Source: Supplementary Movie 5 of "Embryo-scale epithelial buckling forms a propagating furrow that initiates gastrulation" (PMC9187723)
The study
The authors combine whole-embryo light-sheet imaging, laser manipulation and a 3D mechanical model to study how the ventral furrow (the fold of the prospective mesoderm) forms at the start of gastrulation in living Drosophila embryos.

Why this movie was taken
To compare the ventral tissue at different positions along the anterior-posterior (AP) axis of one wild-type embryo. Eight digital cross-sections at different AP positions are shown side by side at each time point, taken from multi-view light-sheet (MuVi SPIM) data. The grey signal is probably a membrane marker (Gap43::mCherry), though the stock is not stated for this movie. The ventral side appears to be at the bottom, inferred from where the guide line starts; which end of the row is anterior is not stated. The thin horizontal line is a drawn eye guide for furrow apex position, not part of the embryo. The printed clock runs from -10.35 to 16.65 min over 61 frames, about 27 s apart if evenly spaced. Scale bar 100 µm.

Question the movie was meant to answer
How do the shape and position of the ventral surface change over time, and how do they compare between AP positions?

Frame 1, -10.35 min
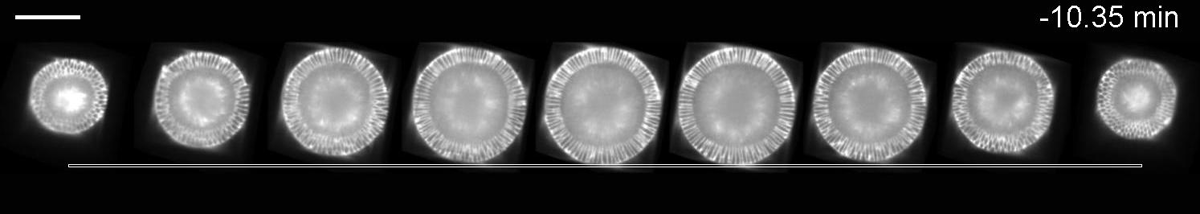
The Drosophila embryo here is a single epithelium wrapped around a yolk-filled core, with each section cutting across it at a different AP position. During cellularization, membrane grows inward between the cortical nuclei and turns the syncytium into tall columnar cells whose apices face outward. In other work, Twist and Snail specify a ventral strip of mesoderm, where Fog and T48 signalling activates Rho1 and apical myosin II. This contractile network spans cells through adherens junctions, shrinks the apices and helps fold the strip inward. Because the strip runs along most of the embryo's length, tension along AP could couple its furrow across positions; comparing sections tests whether the ventral surface moves in concert or locally.

At -10.35 min the embryo is still before folding, probably late in cellularization. Membranes, probably Gap43-labelled, already separate tall, radially aligned cells around the yolk in every section, and the ventral outline remains convex, with no indentation. The mid-embryo rings are largest and their ventral surfaces lie nearest the guide line, while those toward both poles are smaller and sit farther from it, reflecting the tapering egg. So the ventral midline starts out curved along AP, a baseline for judging later movement. Near the poles cells look shorter and stacked, probably because the section cuts them obliquely.

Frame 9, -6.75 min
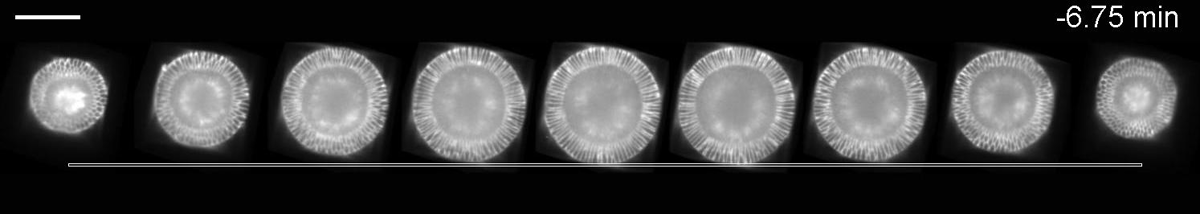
The blastoderm cells are lengthening while the epithelium keeps its pre-folding shape. At every AP position the ventral surface stays convex and keeps its distance from the guide line, so there is no sign of flattening, indentation or one region moving ahead of the others. Any contractile force in the presumptive mesoderm is therefore still too weak or too poorly connected to bend the tissue. Myosin is not visible here, so its apical build-up could already have begun.

In the mid-embryo sections the lateral membranes reach about 6 µm deeper toward the yolk over these 3.6 min, roughly 1.6 µm per minute, by similar amounts dorsally, laterally and ventrally. A steady, ring-wide advance under a nearly fixed outer surface fits cellularization still in progress, with membrane added to every cell rather than a mesoderm-specific change. The signal dims by several percent in all sections, so the fading of bright spots near one pole is more likely bleaching than membrane redistribution.

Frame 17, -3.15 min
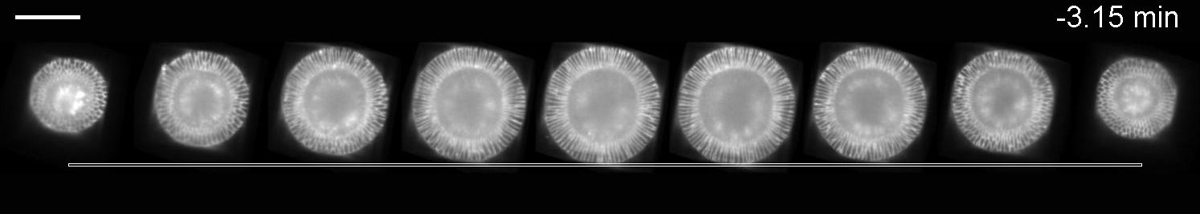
The blastoderm cells are still lengthening, so the embryo is finishing cellularization rather than starting to fold. In the mid-embryo sections the lateral membranes reach another 5-6 µm deeper dorsally and laterally in 3.6 min, about 1.5 µm per minute, while the outer surface stays put, so the cell layer thickens and the yolk-filled core narrows. The pace is close to that of the previous minutes, which supports one continuing phase of membrane ingression. In other work, this growth is fed by vesicle delivery to the lateral membrane and guided by microtubules, with actomyosin at the furrow canals later closing the cell bases; none of these is resolved here.

The ventral cells lengthen too, but by only about 3 µm, so at this stage the presumptive mesoderm is not ahead of the rest of the ring. Ventrally, the surface remains convex and does not leave its starting position by more than about a micrometre at any AP level. Apical myosin may already be assembling in the mesoderm, but tension there has not yet produced visible bending, and the midline keeps its original AP curvature.

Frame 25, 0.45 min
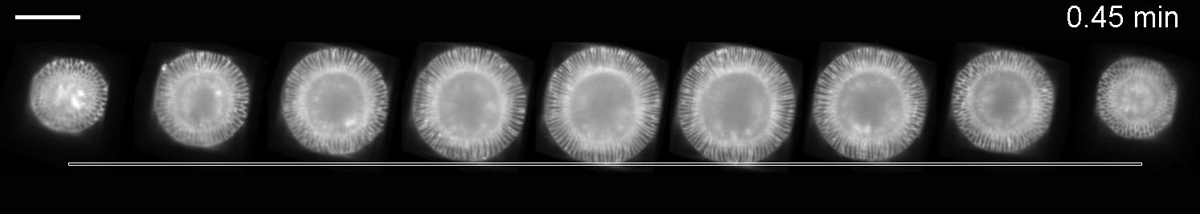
The blastoderm cells continue to elongate, now unevenly around the ring, and the ventral mesoderm still has not folded. In the mid-embryo sections the basal ends of the lateral membranes sit about 6 µm deeper dorsally, 4 µm ventrally and less than 3 µm laterally, while the outer surface holds its place. Lateral cells are therefore slowing toward their final height while dorsal cells keep growing, as expected late in cellularization. Because the layer thickens inward at a nearly fixed outer contour, the cells are probably taking up or displacing yolk cytoplasm as membrane is added; neither process is resolved here.

The clock passes zero without an abrupt change at the outer surface, so whatever event defines zero is not obvious in these sections. The ventral midline shows no indentation at any AP position and keeps its original curve. In other work, weak, uncoordinated apical myosin pulses precede sustained constriction; such activity could be under way here without bending the tissue.

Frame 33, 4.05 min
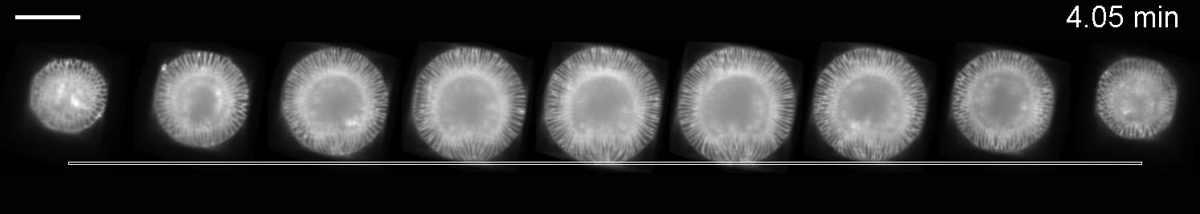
The ventral mesoderm is starting to behave differently from the rest of the blastoderm, probably as apical constriction begins. In the mid-embryo sections the ventral cell bases move about 12 µm inward over these 3.6 min, against about 5 µm dorsally and only 1 µm laterally, and the difference opens soon after 0.45 min. The ventral layer is thus thicker, the yolk core beneath it is flatter, and the bright inner band at the cell bases becomes blurred ventrally while staying sharp dorsally. Lateral membranes there also look less evenly radial. Several neighbouring mid-embryo sections share these changes.

In other work, medioapical myosin narrows the ventral apices, and because cell volume stays nearly constant, cytoplasm moves basally and the cells lengthen (PMC7054018). That would explain a change on the basal side before a groove appears outside. Locally faster completion of cellularization could also contribute, since apices and myosin are not resolved here.

The outer ventral surface may be flattening by a micrometre or two, but no AP position shows a clear indentation, and the midline essentially keeps its original curve. Sections near the poles show little ventral change.

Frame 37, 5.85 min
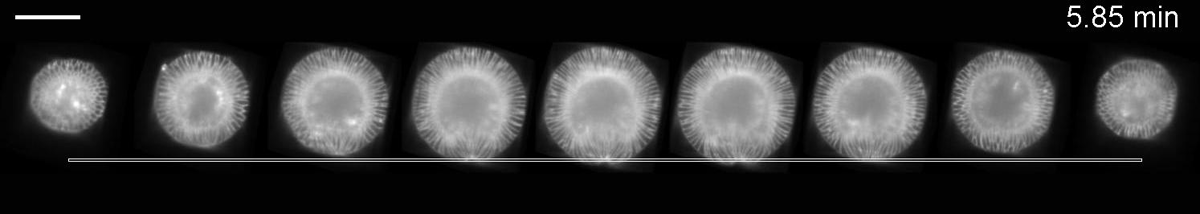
The mid-embryo mesoderm now begins to bend inward, and the first shallow furrow appears. In the central sections, ventral cell membranes fan together toward the midline surface, which flattens and then dips slightly between low shoulders by 5.85 min. The guide line, which follows the furrow apex, shifts inward by only about 5 µm over 1.8 min, so this is a slow start. The converging membranes fit apical constriction and make it a better explanation for the earlier ventral thickening than faster cellularization alone. The cells are probably becoming wedge-shaped, apically narrow and basally broad, under myosin tension that is not visible here.

Several neighbouring central sections change together, whereas toward the poles the ventral surface stays convex and its cells columnar. The initially bowed midline is therefore starting to flatten at its most protruding part. Tension along AP could help by pulling the curved strip straight, but locally stronger constriction would also fit.

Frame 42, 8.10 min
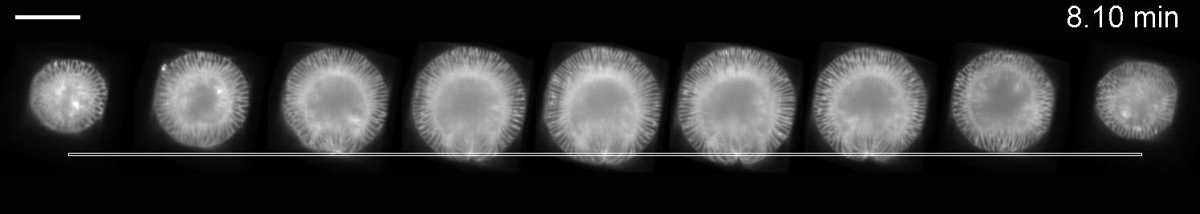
The mid-embryo mesoderm keeps folding and the furrow speeds up. The guide line tracking its apex moves inward about 8 µm in 2.25 min, with the largest step at the end. In the central sections, ventral membranes now curve as a tight fan toward a notch between rounded shoulders, as expected of wedge-shaped cells narrowing apically under myosin tension and pushing cytoplasm basally.

Folding also spreads along AP. The next sections out on both sides now show membranes converging at the midline, and the apex lies near the line across roughly five sections, although the flanking ones have barely indented. The once-bowed midline is thus straightening, with its most protruding part moving most. This fits AP tension through linked apices, but a constriction programme starting later toward the poles could look similar.

Nearer the poles the ventral surface remains convex. One polar section flattens dorsolaterally, perhaps from movement of terminal tissue, whose identity is unclear here.

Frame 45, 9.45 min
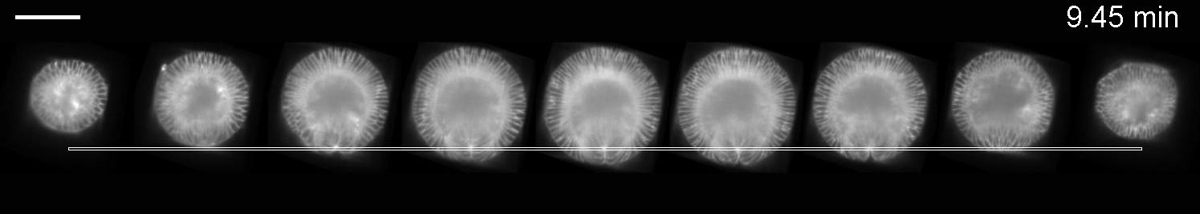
The mid-embryo mesoderm is now folding fast and beginning to disappear from the surface. The guide line at the furrow apex moves inward about 9 µm in 1.35 min, more than one and a half times the earlier average rate, with the largest step first. In the central sections the apex, where ventral membranes converge in a bright spot, sinks to about 20 µm beneath the shoulders. Those shoulders curl together and, in the two most central trunk sections where the furrow closes first, touch by about 9.45 min, so a membrane seam replaces the open notch. Just outside them the notch stays open. The folding tissue also pushes up into the yolk space beneath it. Apical constriction probably still drives this, with wedged cells lengthening basally; lateral tissue may help, but neither force is visible.

The line now also meets the still-convex or flattened ventral surface of sections nearer the poles. Across seven sections the midline, initially bowed by about 28 µm, lies within about 5 µm of one straight line. Because central apices moved inward to the level of regions that scarcely moved, the furrow has straightened a bowed strip, as AP tension predicts. Locally graded constriction remains possible.

The flattened polar section becomes more angular dorsally, probably through separate terminal morphogenesis.

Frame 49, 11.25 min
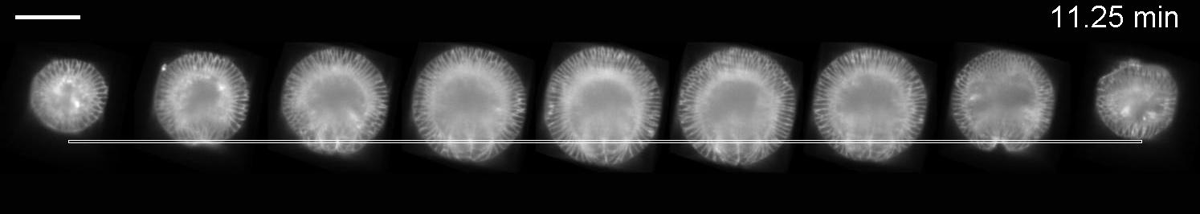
The ventral surface is sealing over the central mesoderm while the furrow spreads along AP. Across the central trunk the shoulders now meet, so the outer contour is nearly round again and a bright midline seam runs inward from the surface to the furrow apex. Bright paired foci appear on either side of this seam. The guide line advances about 11 µm in 1.8 min, so the fast phase continues without further acceleration and the apices stay in line.

Next to the angular polar section the mesoderm is only now folding outright. There, ventral membranes were already converging on a flat surface. A notch appears by about 10.35 min and becomes an open cleft by 11.25 min, its apex sinking while the shoulders stay out. That fits wedge-shaped cells constricting apically, so this region is not simply being pulled straight by its neighbours. Its apex still stays level with the central ones, which suggests mechanical coupling, although a later local constriction programme could do the same. Toward the opposite pole the ventral surface only flattens at most.

On the angular section's dorsal face, a raised cap of small, rounded cells becomes distinct. These are probably pole cells carried dorsally by the posterior midgut primordium, which would make this end posterior and explain the earlier terminal flattening.

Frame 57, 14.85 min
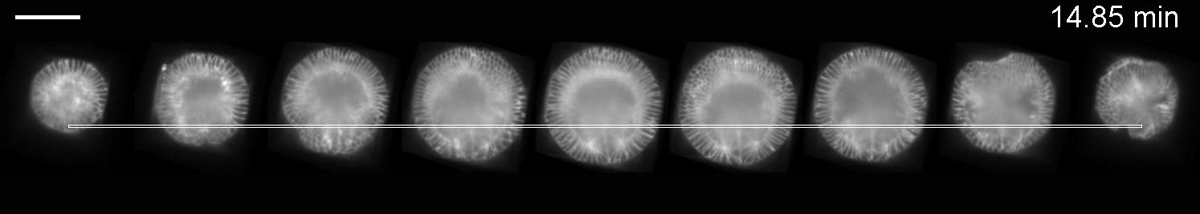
The mesoderm is sinking deeper beneath a ventral surface that has closed in the central trunk, and closure now spreads toward both ends. In the central sections the outer contour is round, the midline seam runs inward between the bright paired foci, and the internalized tissue occupies former yolk space. The seam lengthens and fades as the guide line moves inward about 24 µm in 3.6 min, close to its earlier pace. Wedged cells may now be shortening and pushing inward, as described in other work (PMC9081377), with lateral ectoderm following, though neither force is resolved.

The posterior cleft shuts by about 13 min. The second section from the presumed anterior end forms a notch between small lobes from about 12 min, which is becoming shallow again by 14.85 min. The posterior-most section becomes cleft ventrally by 14.4 min, and the anterior-most stays round.

Dorsal tissue is moving too. Near the posterior, the dorsal surface dents by 14.4 min while the pole-cell cap flattens out of its section, probably as the posterior midgut primordium moves through the fixed planes. About 40% of the length from the anterior end, the dorsal cell bases rise into a peak under a brightening midline, perhaps where a transverse fold such as the cephalic furrow reaches this plane.

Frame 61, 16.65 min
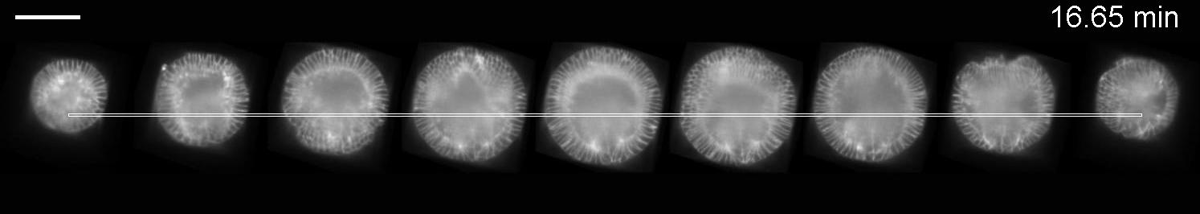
The embryo finishes sealing its ventral furrow while posterior tissue moves dorsally and toward the anterior. In the central sections the outer contour stays rounded and paired bright foci persist either side of the ventral midline, so the mesoderm now lies inside beneath closely apposed ectoderm. The posterior-most cleft and the anterior notch both close by about 16.2 min, so the end regions seal several minutes after the central trunk. The anterior-most section still has no furrow.

The guide line advances another 17 µm, but the midline seam fades toward the yolk and no apex stands out at the line by the end, so the late invagination rate cannot be read from it.

In the section next to the posterior end, small rounded cells appear in the dorsal dent by 16.2 min and form bumps. They are probably pole cells carried forward on the posterior midgut primordium, supporting the earlier AP assignment. In other work, mesoderm sealing coincides with the onset of germband extension and posterior midgut invagination (PMC4636290), so both could be moving this tissue.

Farther anterior, about 40% along the embryo, a bright wedge now cuts into the dorsal midline above peaked cell bases, which strengthens the reading of a transverse fold there, probably the cephalic furrow or a dorsal fold.

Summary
The Drosophila blastoderm is an epithelium around yolk, and in other work its ventral mesoderm folds when Fog/T48–Rho1 signalling drives apical myosin contraction. From -10.35 to about 0 min, lateral membranes deepened toward the yolk all round the embryo, at first by about 1.5 µm per minute, as in late cellularization, while the ventral surface stayed convex and its midline bowed along AP. From 0.45 to 4.05 min the mid-embryo ventral cell bases moved about 12 µm inward, far more than elsewhere, before any groove formed. By 5.85 min ventral membranes fanned toward a shallow dip, consistent with apical constriction. The apex then sank at over 6 µm per minute from about 8 min, and by 9.45 min it had reached the level of barely indented flanking regions. Ectodermal shoulders met first in the central trunk (9.45–11.25 min). A presumed posterior region opened a cleft by 11.25 min that shut by 13 min; an anterior region notched from about 12 min and the posterior-most section clefted by 14.4 min, and both sealed by about 16.2 min. Probable pole cells appeared dorsally near the posterior. Myosin and forces were not visible.

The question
The movie answers this clearly for early folding. The ventral surface starts convex everywhere and bowed along AP, by about 28 µm over the middle 60% of the length. The mid-embryo surface, which protrudes most, indents first (5.85 min) and moves inward most, while flanking regions begin later and the anterior-most section never visibly furrows. By about 9 min the central apices and flanking surfaces lie within about 5 µm of one line, so the furrow has straightened over most of the trunk. The guide line is straight by design; the evidence is that tissue meets it. Surface closure then spreads from the centre toward both ends. By 16.65 min the apex is not resolved at the line, so late depth is uncertain. Tension along AP fits, but graded constriction is not excluded.

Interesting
First, the region near the presumed posterior stays flat, then opens a wide cleft by 11.25 min, about twice as deep as the open central notch ever is. Its constriction may start later, or its lateral tissue may yield less. I am confident of the delay but not of its cause. Imaging myosin along AP, with laser cuts between this region and the trunk, would separate local timing from coupling.

Second, probable pole cells reach a dorsal dent by 16.65 min as the last parts of the ventral furrow seal. In other work, posterior midgut invagination pulls on the germband along AP and coincides with mesoderm sealing (PMC4636290), so it may also pull on the closing furrow. The cells' identity is fairly likely, the interaction a guess. A Vasa marker and blocking midgut invagination, for example in *torso-like* mutants, would test these.

Third, paired bright foci flank the central ventral midline from about 10 min to the end and hardly move while the mesoderm sinks. They could be membrane concentrated at the edges of the folded mesoderm or at the bases of ectodermal shoulder cells. The foci are clear, their identity uncertain. Higher-resolution imaging with Snail and adherens-junction markers would locate them.

